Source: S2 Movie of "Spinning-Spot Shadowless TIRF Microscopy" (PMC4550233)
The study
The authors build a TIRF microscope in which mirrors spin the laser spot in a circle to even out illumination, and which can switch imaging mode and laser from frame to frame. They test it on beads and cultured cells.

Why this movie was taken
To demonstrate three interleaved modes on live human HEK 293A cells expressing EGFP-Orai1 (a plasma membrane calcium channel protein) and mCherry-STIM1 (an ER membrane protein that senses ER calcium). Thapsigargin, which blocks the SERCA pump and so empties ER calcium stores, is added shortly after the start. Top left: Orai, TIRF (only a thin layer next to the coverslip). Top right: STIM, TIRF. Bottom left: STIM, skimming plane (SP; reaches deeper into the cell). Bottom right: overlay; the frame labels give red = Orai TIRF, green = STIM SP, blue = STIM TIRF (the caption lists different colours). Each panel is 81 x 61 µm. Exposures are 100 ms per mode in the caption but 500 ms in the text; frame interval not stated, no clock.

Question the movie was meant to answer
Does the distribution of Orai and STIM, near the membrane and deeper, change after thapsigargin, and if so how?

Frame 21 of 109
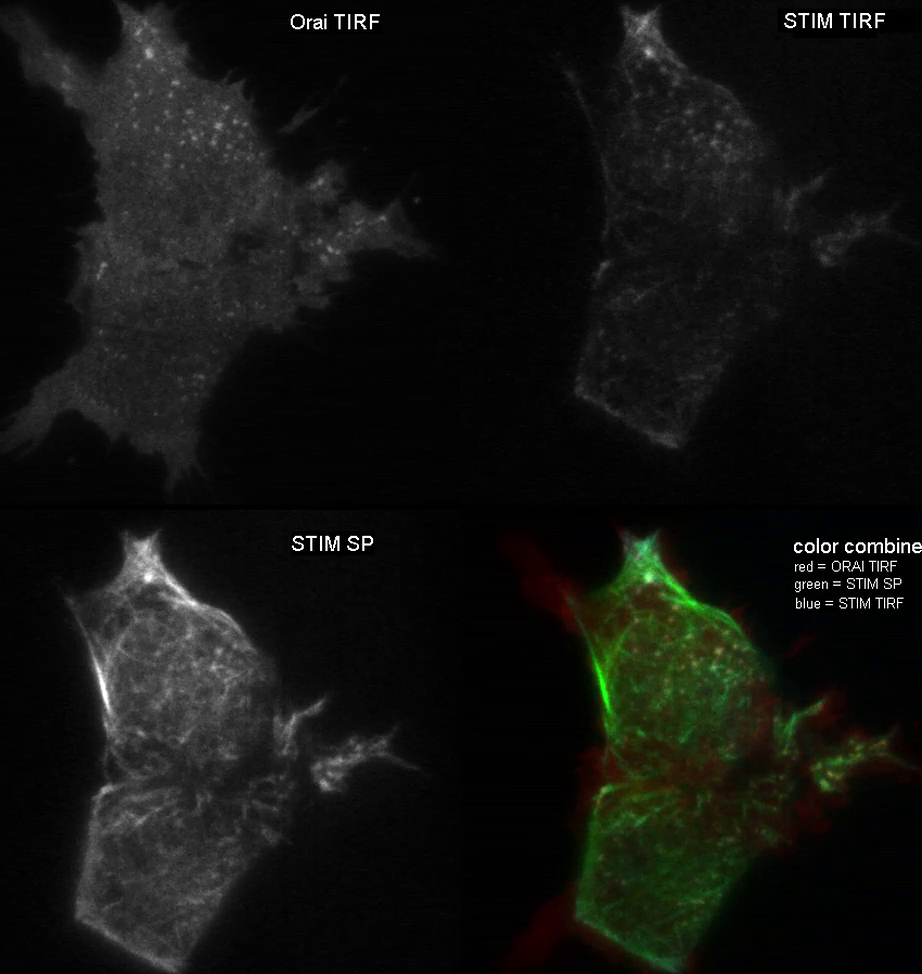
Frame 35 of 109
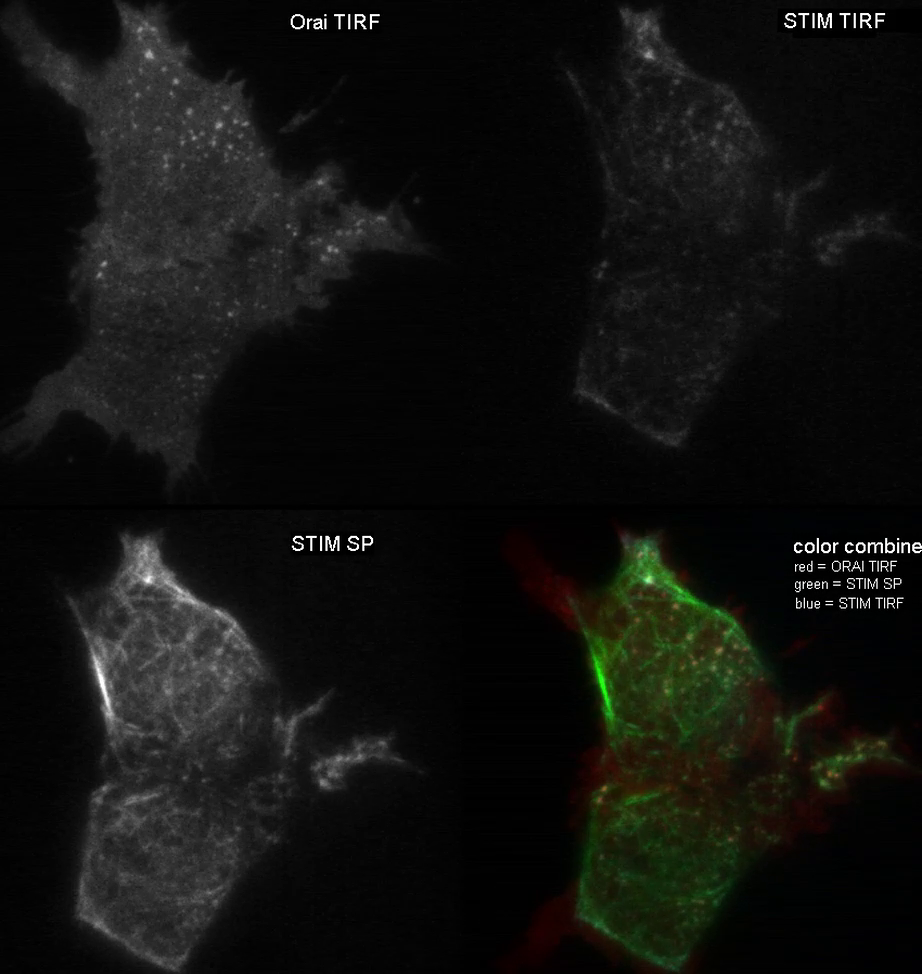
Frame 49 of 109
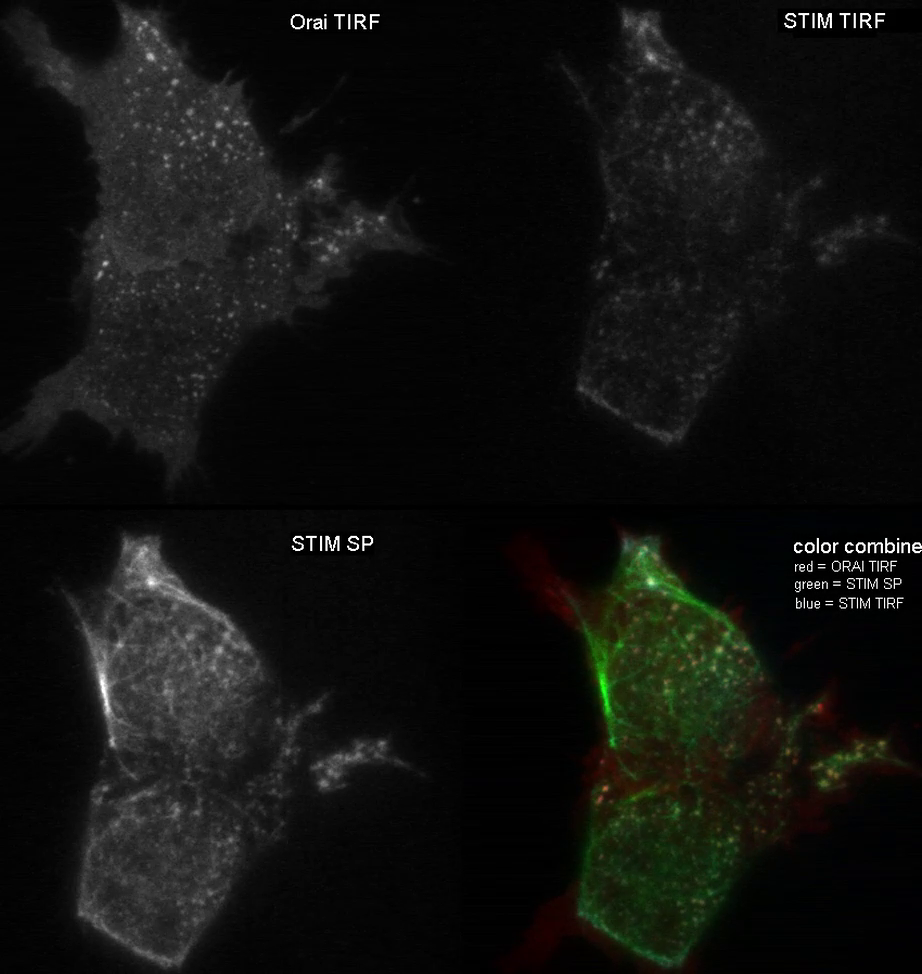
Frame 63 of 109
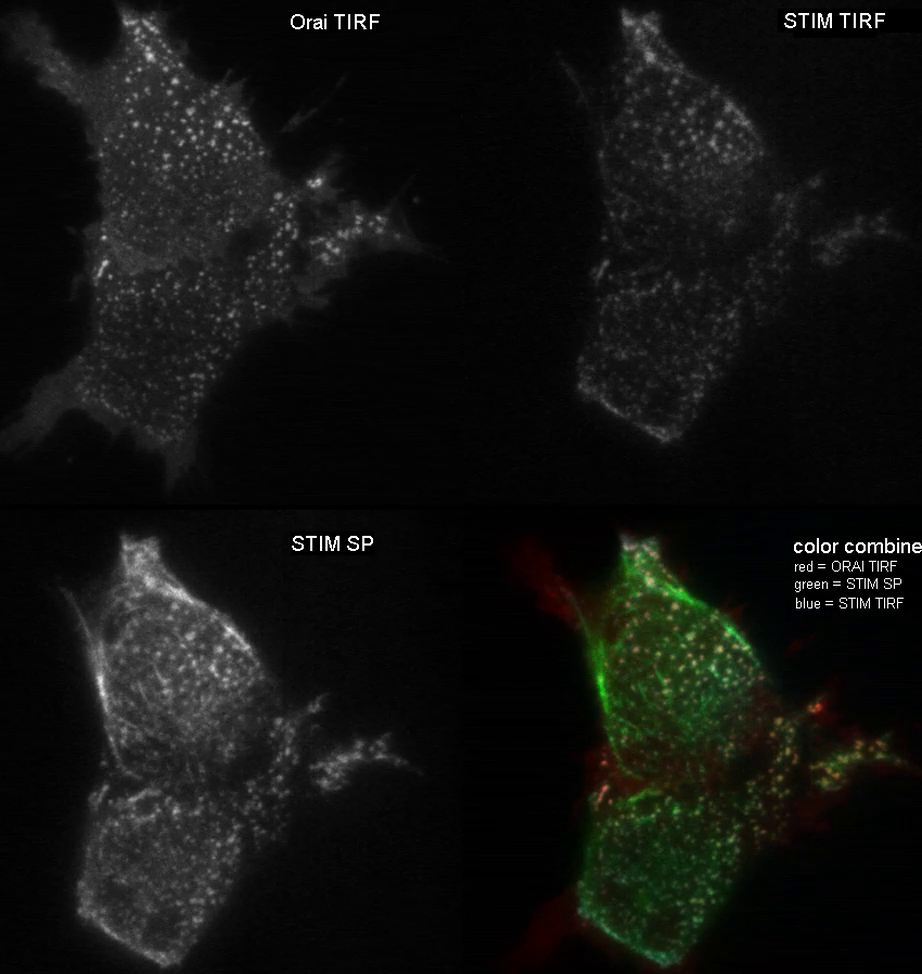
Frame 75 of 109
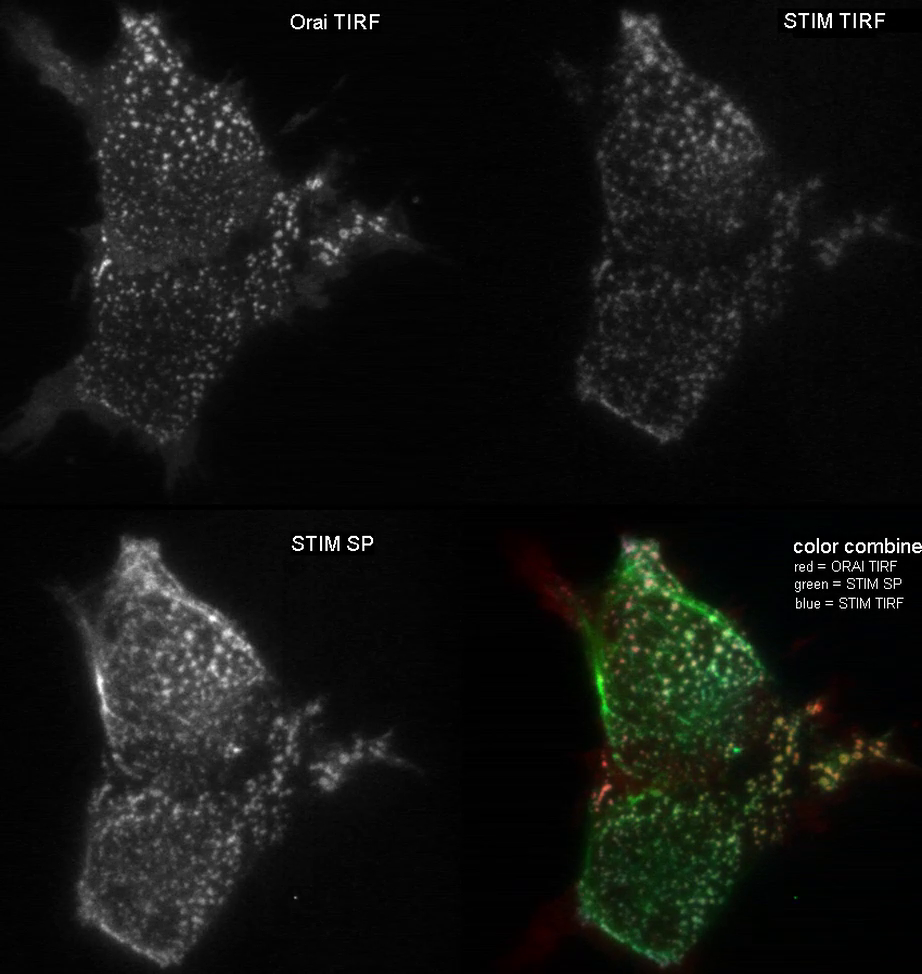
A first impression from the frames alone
Orai1 clusters several frames before most STIM1 builds up at the same contacts. Frames: Orai1 spots multiply in the lower cell from about frame 30, while STIM1 in TIRF is still level and rises only later; the notes put the lead at about ten frames. Established: STIM1 is the sensor and Orai1 is trapped by it, so STIM1 should arrive first or together. Inference: a small pool of STIM1 already at contacts may activate and capture channels before bulk STIM1 arrives, or Orai1 may gather through lipids or another tether. Different contrast in the two channels is the main alternative, since resting STIM1 signal could hide an early rise.

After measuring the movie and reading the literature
Calcium channel clusters brighten before their sensor
In one movie of two touching cells whose internal calcium store is emptied, clusters of the membrane channel Orai1 reach half their final brightness a few frames before its partner STIM1 does, although STIM1 is already present at those places from the start.

The decisive tests - swapped tags, a STIM1 activation reporter, an Orai1 that cannot bind STIM1, a known contrast curve, a second experiment - cannot be run on this movie. What follows is one movie of two overexpressing cells.

STIM1 senses the loss of ER calcium and traps Orai1 at ER-plasma membrane contacts, so it should arrive first or together. I measured both proteins at 308 contacts, each on its own scale. Orai1 reaches half its rise first in 2 of 2 cell bodies: by 6 frames (3 to 9) in the lower cell, 9 (7 to 12) in the upper and 4 (1 to 10) on the flank. Between 76 and 91% of single contacts there agree, 6 to 17% go the other way, and the left leg and far process show no half-time lag. That argues against panels out of step. The display curve is unknown: an Orai gamma of 2 would cut the half-time lead to one frame in the lower cell and flank, but leave 7-9 in the upper cell. The upper cell is thus the firm case.

Orai1 does not gather away from STIM1. The two share a pattern from the first frames (r 0.42-0.77) and STIM1 is enriched at Orai1 peaks throughout. At sites with little of either at rest, no 10% lag is resolved, though a half-rise lead of 4-6 frames stays. In the upper cell the lead is longer where resting STIM1 is high (9 frames more at 10% rise, 2 to 16), and there Orai1 gains 15% while STIM1 shows no net gain. In the lower cell this difference is not resolved (1, -6 to 9), and STIM1 does rise by 26% at such sites.

My leading reading, at about even odds, is that resident STIM1 activates in place and captures channels while resting signal hides its small early change. A display or baseline effect remains serious at about 35%. Running out of free Orai1 may help, since Orai1 against STIM1 is concave, but with no delay it loses to a simple lead in the lower cell and is undecided elsewhere. Nor does off-site STIM1 texture fall, as general tubule clearing would predict. STIM1-independent gathering has no support.

The paper shows before and after images and notes the pre-existing spots, with no kinetics. The nearest opened paper, PMC4406124, times Orai1 clustering but, in the passages read, not against STIM1 at the same contact. Resident STIM1 puncta are known. What may be new is only the paired order of arrival, and the classical kinetic papers could not be checked.

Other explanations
(a) Display/baseline effect only, STIM truly first or simultaneous (about 0.35). For: no resolved 10% lag at fresh sites, STIM dim, gamma unknown, Orai gamma 2 nearly removes the lower-cell and flank half-time lag. Against: upper-cell lag stays 7-9 frames at that gamma, and upper fresh sites still lag at 50% (4..9).
(b) Supply limit or saturation of Orai1 with no delay (about 0.1 as main cause): indecisive in the upper cell and flank, loses in the lower cell. 
(c) Orai1 gathers by lipid or another tether without STIM1 (about 0.05): no support; STIM is enriched at Orai peaks at all times tested (z 4-22), and PMC6658532 concludes recruitment is solely through STIM. Enrichment is correlation, so not formally excluded.
(d) Panels out of step in time (<0.03): left leg and far process show no half-time lag in the same frames, though their counts are small (10, 15).
(e) EGFP bleaching flattening late Orai: one Orai-only leg falls 24.4 to 19.7, another rises 20.2 to 28.3; may add to late lag, cannot make the early one.
(f) Bleed-through of EGFP into STIM: Orai-only legs give only background in STIM. mCherry into Orai not testable; emission filters not listed in the passages found.

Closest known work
Nearest opened: PMC4406124 (passages): Orai1-RFP clustering time courses with YFP-STIM1 or STIM1L; same onset delay, slower accumulation with STIM1L; mentions pre-formed STIM1-Orai1 clusters in muscle. Left as new here: paired Orai1 and STIM1 timing at the same contacts, with Orai1 reaching half-rise first.
PMC7958290 (passages): endogenous STIM1 puncta hold about 10 molecules at rest and about 15 after depletion: resident pool, modest gain. Differs: native levels, no significant resting colocalisation, no Orai1 clustering, no paired kinetics.
PMC6658532 (passages): Orai1 recruited solely through STIM; no resting enrichment, unlike here. 
PMC4246082 (passages): wild-type co-clustering only after depletion. PMC3505497 (passages): review, STIM1:Orai1 ratio not fixed. PMC3306384 (passages): no order of arrival.
PMC6461473 and PMC4603497 not in the collection. Ten searches found no report of this lead; the classical kinetic papers were not available, so absence is weak evidence.

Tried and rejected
Fixed panel time offset. Saturation. Gamma as sole cause: rejected for the upper cell, not for the lower cell or flank. First split by resting level shared frames between selection and baseline; repeated with separate frames it weakened and a direct block-bootstrap difference held in 1 of 2 cells. My earlier figure of a 40% Orai gain at high-STIM upper sites used the selection frames as baseline; corrected to 15%. Early rise of mean STIM as evidence that STIM was not level: withdrawn, Orai and SP step at the same frames. Zero-delay saturation as the full explanation: failed in the lower cell. Loss of tubular STIM as masking: not seen off-site. A check gave no output and was rerun as a check.

